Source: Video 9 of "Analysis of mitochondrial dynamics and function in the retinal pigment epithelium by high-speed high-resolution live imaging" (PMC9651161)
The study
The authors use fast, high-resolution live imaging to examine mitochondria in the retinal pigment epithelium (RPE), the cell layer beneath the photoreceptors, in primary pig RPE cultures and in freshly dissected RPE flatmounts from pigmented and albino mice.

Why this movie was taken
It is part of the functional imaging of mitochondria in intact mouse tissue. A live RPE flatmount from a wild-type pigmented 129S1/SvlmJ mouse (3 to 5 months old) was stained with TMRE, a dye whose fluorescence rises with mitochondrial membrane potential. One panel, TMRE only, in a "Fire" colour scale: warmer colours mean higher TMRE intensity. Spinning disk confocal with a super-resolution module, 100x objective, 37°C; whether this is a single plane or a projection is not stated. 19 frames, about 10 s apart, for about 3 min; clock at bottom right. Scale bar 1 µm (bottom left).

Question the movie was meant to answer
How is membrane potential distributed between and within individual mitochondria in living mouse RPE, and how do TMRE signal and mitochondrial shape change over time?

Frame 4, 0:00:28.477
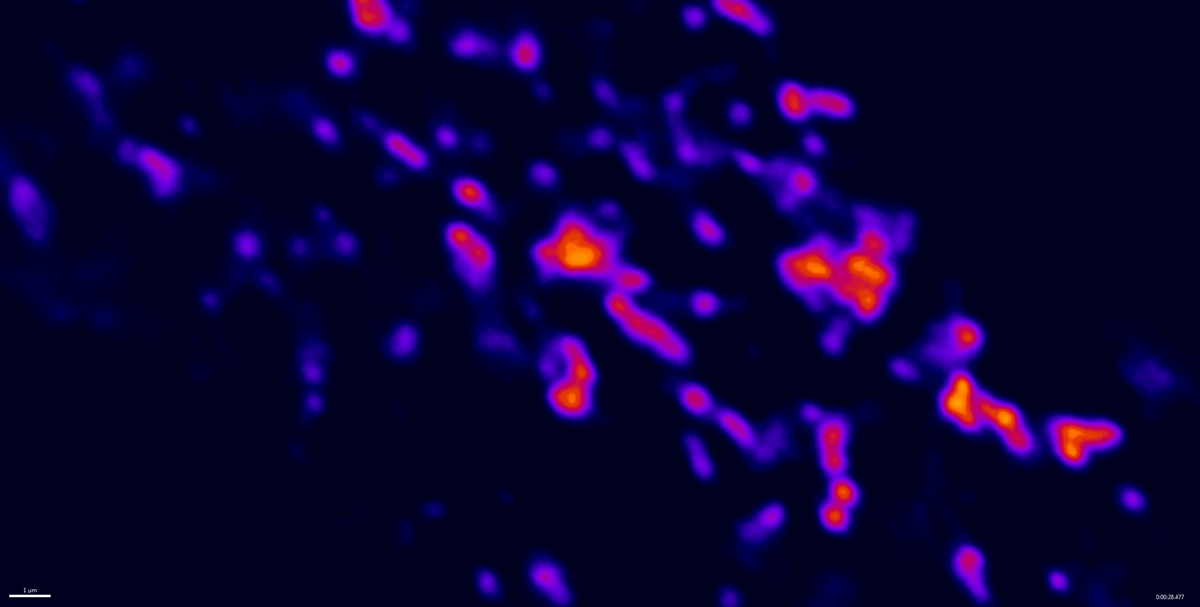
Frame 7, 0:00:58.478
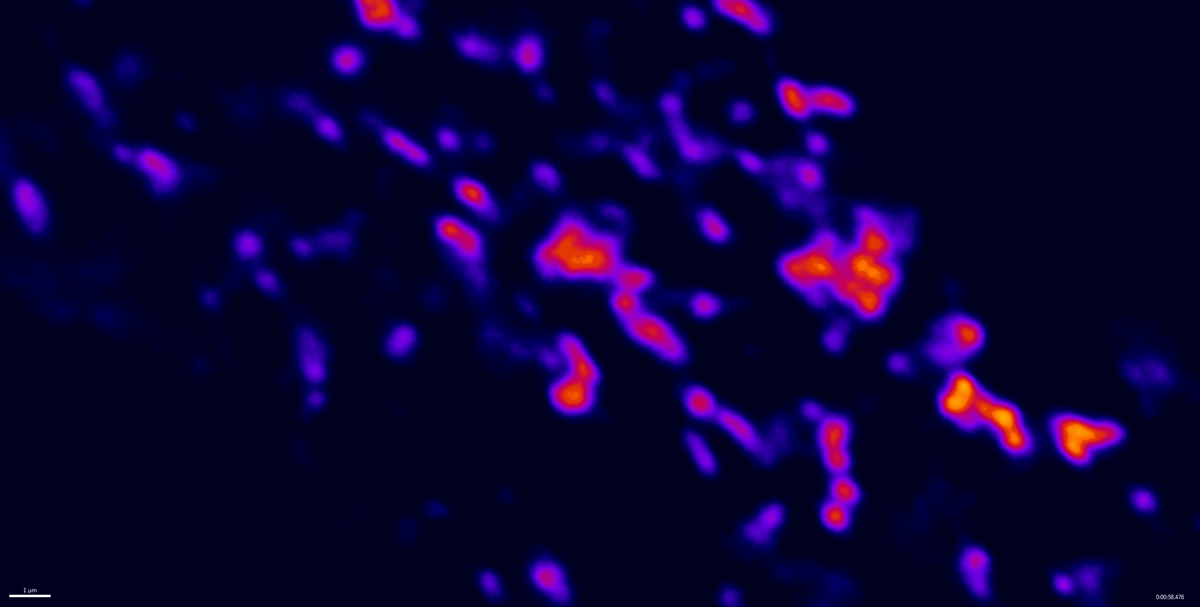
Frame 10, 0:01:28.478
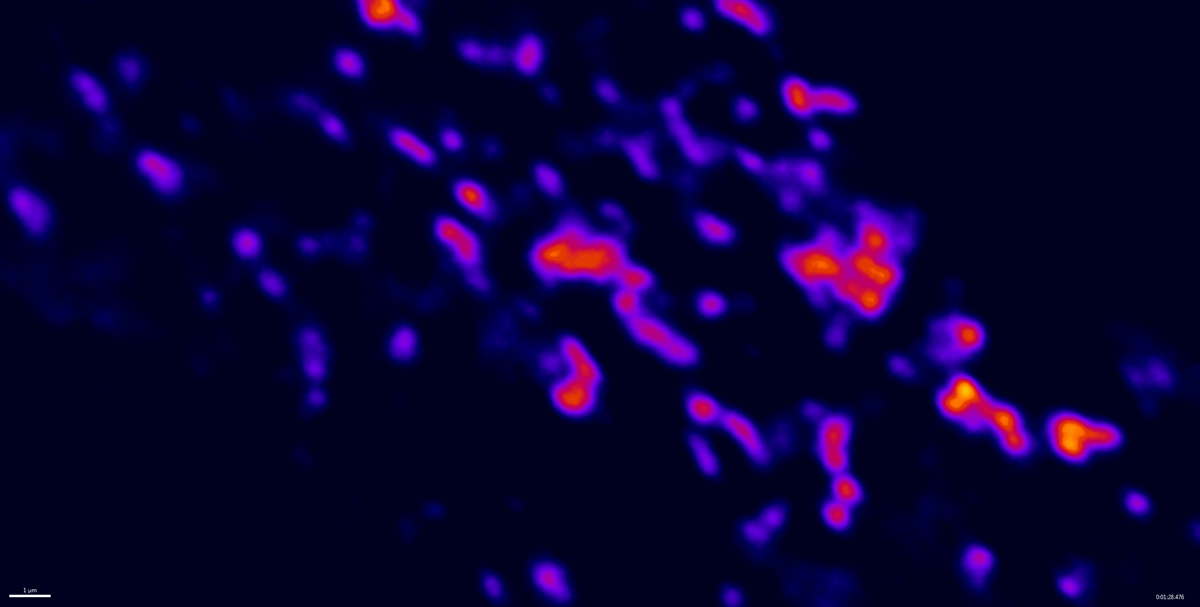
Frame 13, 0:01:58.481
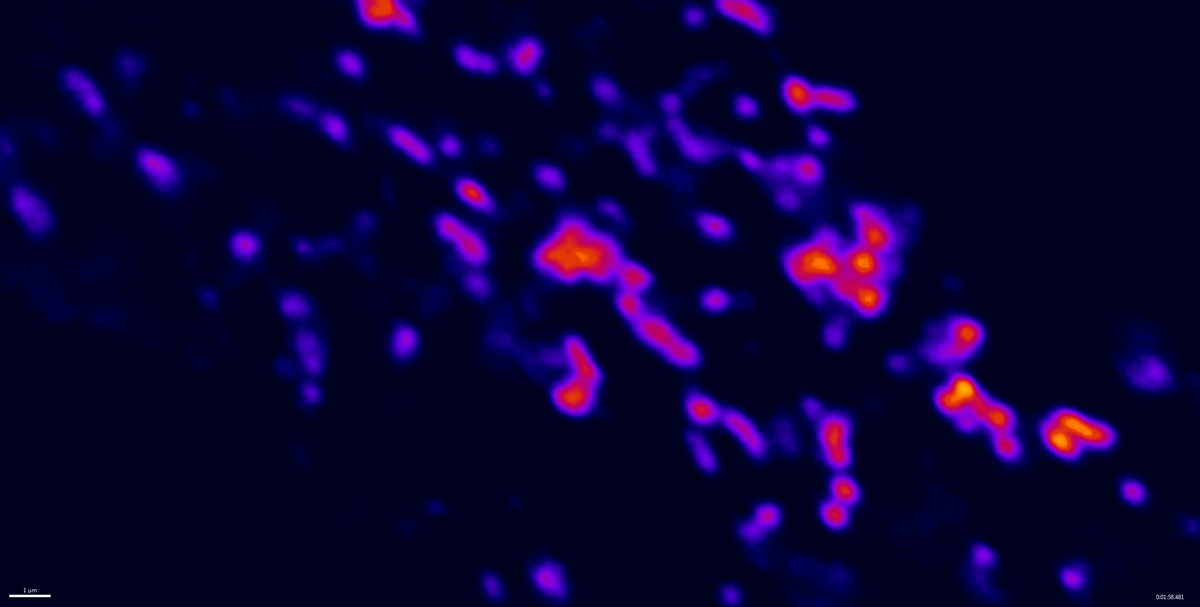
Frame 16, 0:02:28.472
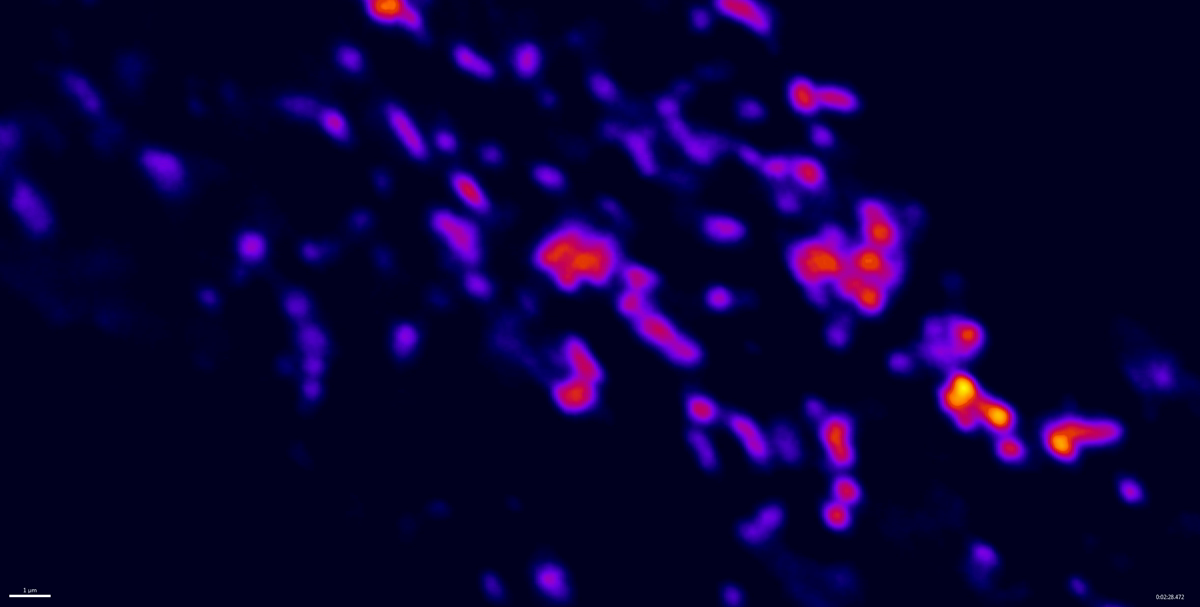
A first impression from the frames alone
One mitochondrion loses TMRE signal, loses its hot end and resolves into unequal pieces, one of them dim and wide. Seen: the dim skirt below the rod thins (frames 4-7). The hot upper end is then lost and a bead becomes distinct beyond a dim gap (around frames 11-14). The remainder broadens (16-17) and resolves into a small upper bead and a wider, dimmer body (18-19). The notes put its final peak below half its starting value, against about 14% for the field. A neighbouring rod just above keeps its hot centre throughout, so bleaching of the whole field cannot explain this. Established: in other cells, fission can give daughters of unequal potential, and matrix swelling or depolarisation can accompany rounding. Inference: signal loss and broadening begin before the pieces separate, so depolarisation may come before division, or the matrix may swell and dilute the dye. Two or three overlapping organelles sliding apart and tilting out of focus remain equally possible.

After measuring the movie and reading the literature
A fading mitochondrial rod of uncertain cause
In living mouse eye-lining tissue one glowing group of mitochondria fades and spreads apart over three minutes, but it already has two bright spots and a dim blur at the start, and the movie cannot tell lost electrical charge from parts sliding or tilting.

A falling TMRE peak means lost membrane potential only if dye leaves the organelle; a peak also falls when an object widens, tilts or leaves the optical section. The tests that would decide, a z-stack, a matrix marker and raw counts, do not exist for this movie. The one available test, integrated signal, came out mixed. The cause is therefore untested, and the claim covers one complex in one movie.

What is seen: the rod's peak falls to 0.44 of its start while the neighbour above keeps 0.82 and the field 0.83. Only 1 of 52 fully followed maxima falls further, but others reach 0.60-0.65, so this is the end of a continuum. The skirt thins, a bead becomes distinct and the rod broadens, as the first reader said.

What needs correcting: "one mitochondrion" already shows two maxima 0.5 µm apart and a dim lobe below in frame 1. The proposed refuter is partly met; depth and membrane continuity are unknown. The loss is not steady: the total in a fixed outline falls to 0.64 at frame 9, returns to 0.83 at frame 15 and ends at 0.56.

The integral does not settle depolarisation. In a linear four-part fit the two bright lobes end at 0.90 of start, no lower than the field, while the skirt and bead end at 0.24. That conservation is fragile: a fifth component gives 0.73, a display gamma of 1.5 gives 0.61 and of 2 gives 0.40. Discs on the two spots, with no fit, end at 0.45-0.55, partly because they include the skirt and miss spread signal. After frame 8 the largest discs still drop to 0.71 of their value there, against 0.88 for the field, mostly in the last two frames.

The reading I prefer, at about 45%, is geometry: overlapping mitochondria or lobes slide and tilt. Early separate parts, the recovery and the sliding fit it; the extra loss from discs and polygon speaks against it. Partial depolarisation (20%), unequal fission (15%) and swelling (10%) stay open. In the paper's two-dye movie, TMRE and MitoTracker falls correlate, but with six maxima and a partly potential-dependent reference dye.

The nearest paper is the source itself, which reports focal potential loss before fission in this same movie and shows it in Fig. 6D on a different mitochondrion. Bulging with depolarisation before division is known in neurons. At most this adds one further candidate of a known kind.

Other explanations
1. Partial depolarisation of some or all lobes, before or during separation (about 20%). For: peak 0.44 of start; disc integrals 0.45-0.55 and gamma >1 fits fall well below the field. Against: linear four-part fit keeps 0.90; total recovers in frames 9-15, though transient depolarisation can recover too.
2. True fission with an unequal daughter (about 15%; may overlap with 1). For: upper lobe halves and stands apart in frames 18-19; the authors report a similar event in this movie. Against: A and B are distinct from frame 1.
3. Matrix swelling with dye dilution (about 10%). For: B widens with integral 46 to 60 in the linear fit. Against: part of B may come from A or a faint bulge in frames 14-19; not robust to a fifth component or gamma.
4. Light-induced flicker or dye unquenching (about 5%). 500 nM load; shape change is not explained.
5. Bleaching or drift of the whole field, or display scaling (about 5% as main cause). Bleaching explains about 17% only; neighbour keeps 0.82. A non-linear display changes the size of the loss, not its presence.

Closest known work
Nearest, opened: PMC9651161 (source): same movie, dye and tissue, and the same kind of event (TMRE loss before separation) on another mitochondrion. New here is only a second candidate and its integrated-signal check, which is inconclusive.
PMC5472732 (opened): cultured neurons; inner-compartment constriction with bulging and transient depolarisation, often before division; has matrix and outer-membrane markers absent here.
PMC8278022 (opened): spontaneous transient depolarisation of single mitochondria with TMRE; fission not the subject in the passages read.
PMC3587568 (opened): TMRM fluctuations and quench/unquench effects in neurons.
PMC11240580 (opened): RPE mitochondria redistribute after light onset, by electron microscopy.
PMC5836020 (opened, no matching passage). PMC2234339 (Twig 2008) could not be opened; its unequal-daughter result is from memory.

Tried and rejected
My first reading, that conserved A+B signal rules against depolarisation, is withdrawn: jittered starts agreed but tested only convergence; a fifth component, other display curves and fit-free discs did not agree. Bleaching or drift as sole cause: rejected. Watershed split of bead and rod: unstable in frames 9 and 12. Track linking loses 30 of 82 maxima and can swap neighbours. Visible control: Fig. 6D's fragment dims by the same peak measure, though not steadily and missed in frame 4. Movies 2 and 5 lack TMRE.

